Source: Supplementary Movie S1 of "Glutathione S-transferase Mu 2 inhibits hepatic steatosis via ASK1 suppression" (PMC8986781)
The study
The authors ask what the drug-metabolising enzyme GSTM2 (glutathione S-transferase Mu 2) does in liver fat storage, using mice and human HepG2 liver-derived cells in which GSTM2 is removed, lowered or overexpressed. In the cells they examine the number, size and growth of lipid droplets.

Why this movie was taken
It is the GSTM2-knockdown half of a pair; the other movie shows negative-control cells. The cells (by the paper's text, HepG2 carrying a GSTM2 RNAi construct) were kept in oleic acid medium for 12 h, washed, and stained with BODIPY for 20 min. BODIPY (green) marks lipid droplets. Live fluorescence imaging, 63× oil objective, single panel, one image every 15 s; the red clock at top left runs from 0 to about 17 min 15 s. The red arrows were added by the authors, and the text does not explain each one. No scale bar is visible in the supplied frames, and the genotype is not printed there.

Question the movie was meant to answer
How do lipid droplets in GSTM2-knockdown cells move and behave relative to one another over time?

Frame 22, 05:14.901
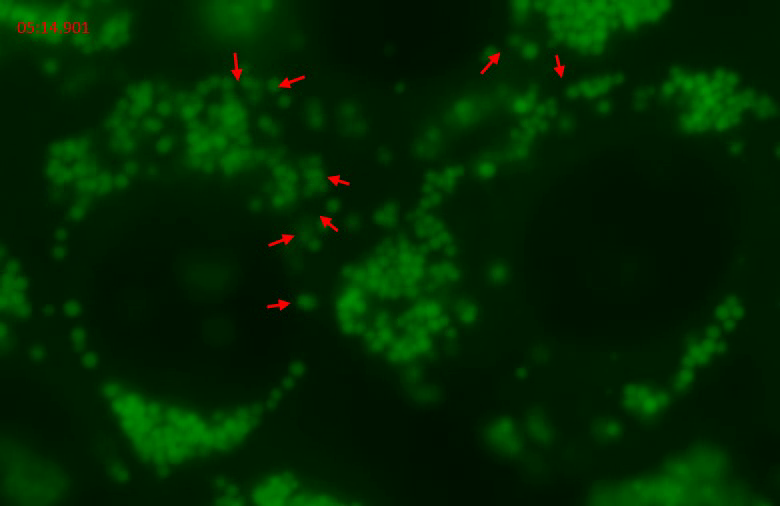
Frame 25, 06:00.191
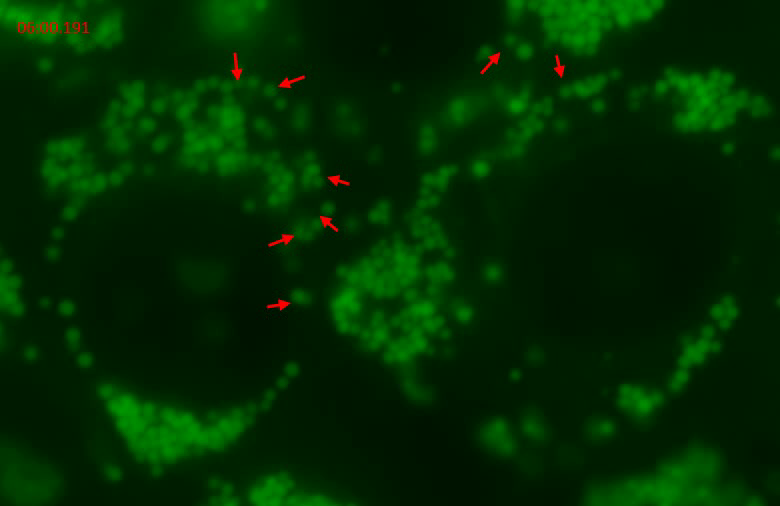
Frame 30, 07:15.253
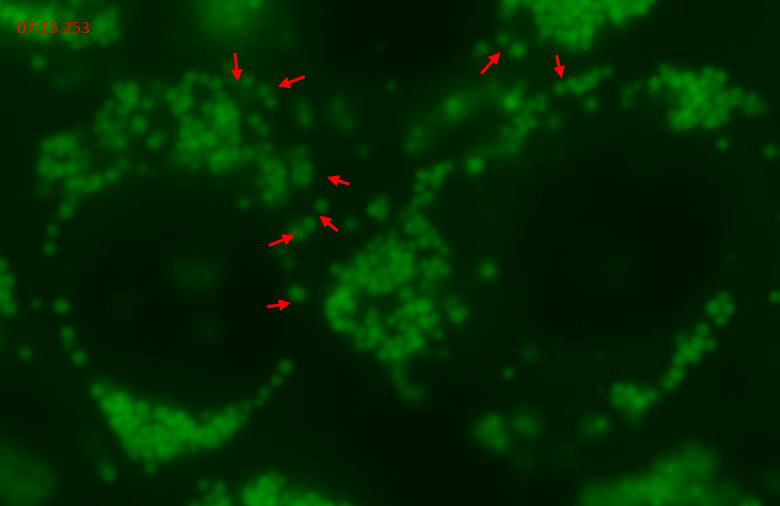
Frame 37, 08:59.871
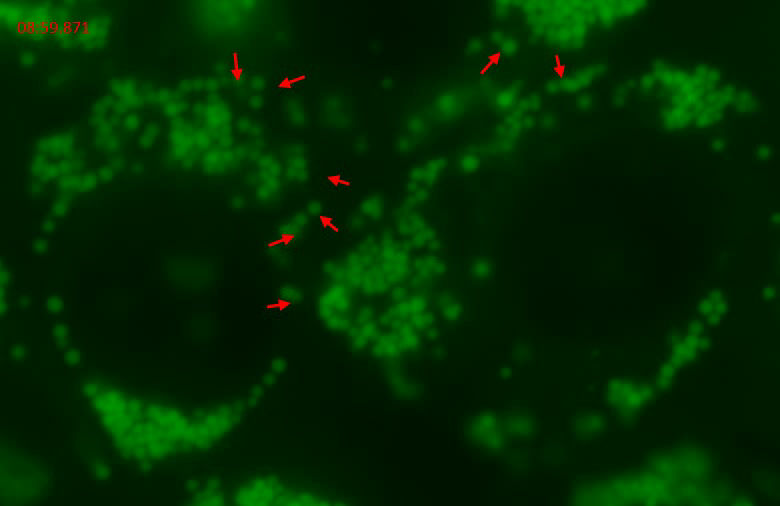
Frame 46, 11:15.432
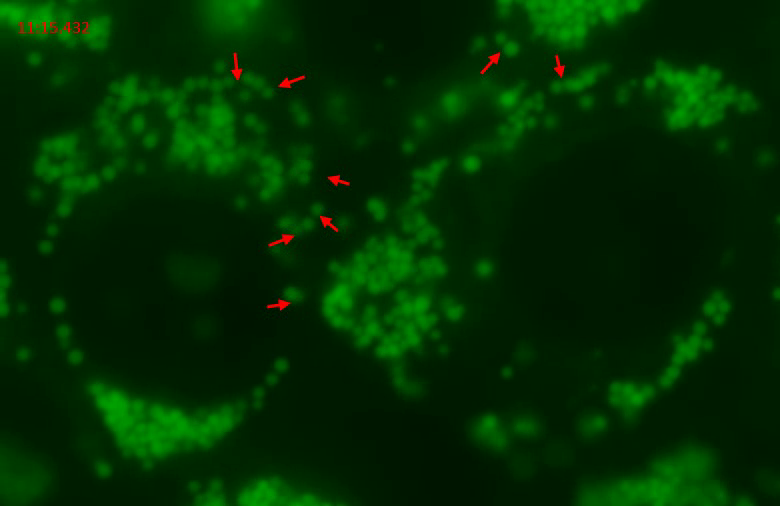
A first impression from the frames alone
The pair may end by gradual one-way lipid transfer, not sudden coalescence. Seen: the two lobes look similar in frames 8 to 16. From about frame 24 the lobe farther from the large cluster is brighter, and the other looks like a dimmer shoulder in many sampled frames (24 to 28, 36 to 48). The spot is round from frame 50 to the end. The notes treat this as either abrupt fusion or a partner hidden in depth. A third reading is that one droplet drained into the other over about six minutes. Known: CIDE-family proteins move neutral lipid from the smaller to the larger droplet across a contact over minutes. Inference: the long asymmetric phase could be the missing intermediate. A tilting pair with one lobe leaving focus would look similar, and the intermittent return of elongation favours tilt for part of it.

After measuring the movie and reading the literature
Droplet pair rounds up suddenly, not by draining
One touching pair of fat droplets in a GSTM2-knockdown liver cell keeps an almost constant brightness ratio for minutes and then looks like one round spot from one 15-second frame to the next, so slow drainage of one droplet into the other is not supported, although sudden fusion and a partner turned out of view cannot be fully told apart.

What is missing first: no z-stack or faster sampling exists, so the test that separates true fusion from a pair turned on end cannot be run. Everything here is one pair, in one cell, in one movie.

The question is how two docked lipid droplets beside the left nucleus end. The first reader suggested that one drains into the other over about six minutes.

I followed the pair through all 70 frames, corrected global brightness jumps, masked the author's arrow and fitted two spots per frame. The lopsided pair is real. Its lobes are near-equal in frames 7-12; the lobe away from the large cluster is the brighter from frame 13.

Drainage predicts that the dim lobe fades through frames 24-49. It does not, measurably: the bright lobe's share is 0.61, SD 0.03, over frames 22-49, with no significant trend, and the average profile along the pair is almost unchanged from frames 13-22 to 45-49. Longer windows do show trends, but most of the change in share comes before frame 17. Simulated six-minute drainage, at the same positions with the same mask, was clearly visible to the fit.

The ending is step-like. Excess elongation falls from 17.6 to 13.8 to 5.1 px2 at frames 48-50. All 21 later frames are rounder than all 49 earlier ones. A step beats a 24-frame ramp by about 17 BIC units, while ramps of one to four frames are nearly as good.

I infer abrupt coalescence (about 58%), mainly because roundness persists. The serious rival is tilt (about 30%). The pair foreshortened reversibly before, its axis turned just before rounding, two of four reference droplets narrowed slightly at that time, and elongation creeps up late. A simulated upright pair with a defocused partner matches the final spot as well as a merged sphere does, so the end state decides nothing. Signal is not a clean test either, because references disagree. Accelerating transfer with a time constant of 15-30 s also remains possible.

In the control movie, two of 80 tracks were inspected and neither looked like fusion; this supports no genotype claim.

The authors arrowed LD-LD contact events and reported more of them after knockdown, without timing this pair. Rapid fusion with persistence, and the warning that stacked droplets mimic it, are published, as is CIDE-type transfer. The proposed slow drainage is not supported; nothing new remains.

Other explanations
1. Pair turned near-upright, partner hidden in depth: about 30%. For: it foreshortens reversibly earlier (frames 1-6, 31); the axis turns just before rounding; two references narrow slightly near frame 50; excess variance creeps up later; simulated defocused stacks match the final spot. Against: roundness persists 21 frames after 49 frames of fluctuating elongation, so the pair would have to stop turning.
2. Fast, accelerating one-way transfer finishing near frame 50: about 6%. In simulation, time constants of 1-2 frames (15-30 s) leave shares of 0.60-0.63 at frame 47, compatible with the observed 0.66; 4 frames or more gives 0.71-0.75 there, with excess variance 10 at 8 frames against 16.5 observed. Not separable from coalescence at 15 s.
3. Six-minute gradual transfer (frames 24-49), the proposal: about 2%. Simulated with the real positions and arrow mask, it shows share near 0.8 and excess variance 6 at frame 48; data 0.63 and 17.6. A 24-frame ramp is about 17 BIC units worse than a step.
4. Gain, whole-field focus, compression or arrow artefact alone: about 4%.

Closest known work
Nearest, PMC3009727 (opened, passages): real-time LD fusion with BODIPY at 63x; membranes join in <10 s, cores merge over about 100 s, volume kept; spontaneous fusion rare; requires persistence and x-z checks because stacked droplets mimic fusion. Same: docked pair, rapid rounding, persistence. Differs: drug-triggered in other cells, with z-stacks. Nothing is left as new here beyond one unproven example in a GSTM2-knockdown HepG2 cell.
PMC9989828 (opened, passages): untagged Cidec in HeLa cells moves lipid to the larger droplet within minutes (17.57 um3/h), accelerating exponentially. This is the proposed mechanism; a slow version is not seen here.
PMC4755750 (opened, passages): CIDEA causes docking, then slow donor shrinkage; no such shrinkage seen here.
PMC5457427 (opened, passages): LDAH promotes LD coalescence after oleic acid; different driver.
PMC10866454, PMC11901133 (search abstracts only): phosphatidylcholine synthesis limits LD coalescence or fusion; relevant to the PCYT1A fall.

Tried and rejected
Raw brightness was rejected because of global gain steps. Elliptical-fit flux changes with shape, so lobe shares come from a fixed-width two-spot fit; after frame 50 those shares swap and are not used. The endpoint test (merged versus stacked) was first run without defocus and seemed to favour merging; with defocus it does not discriminate, and that argument is dropped. Signal conservation was dropped as evidence because references disagree. Control-movie candidates look like regrouped segments, not fusions. Other S1 scan hits were not followed up.

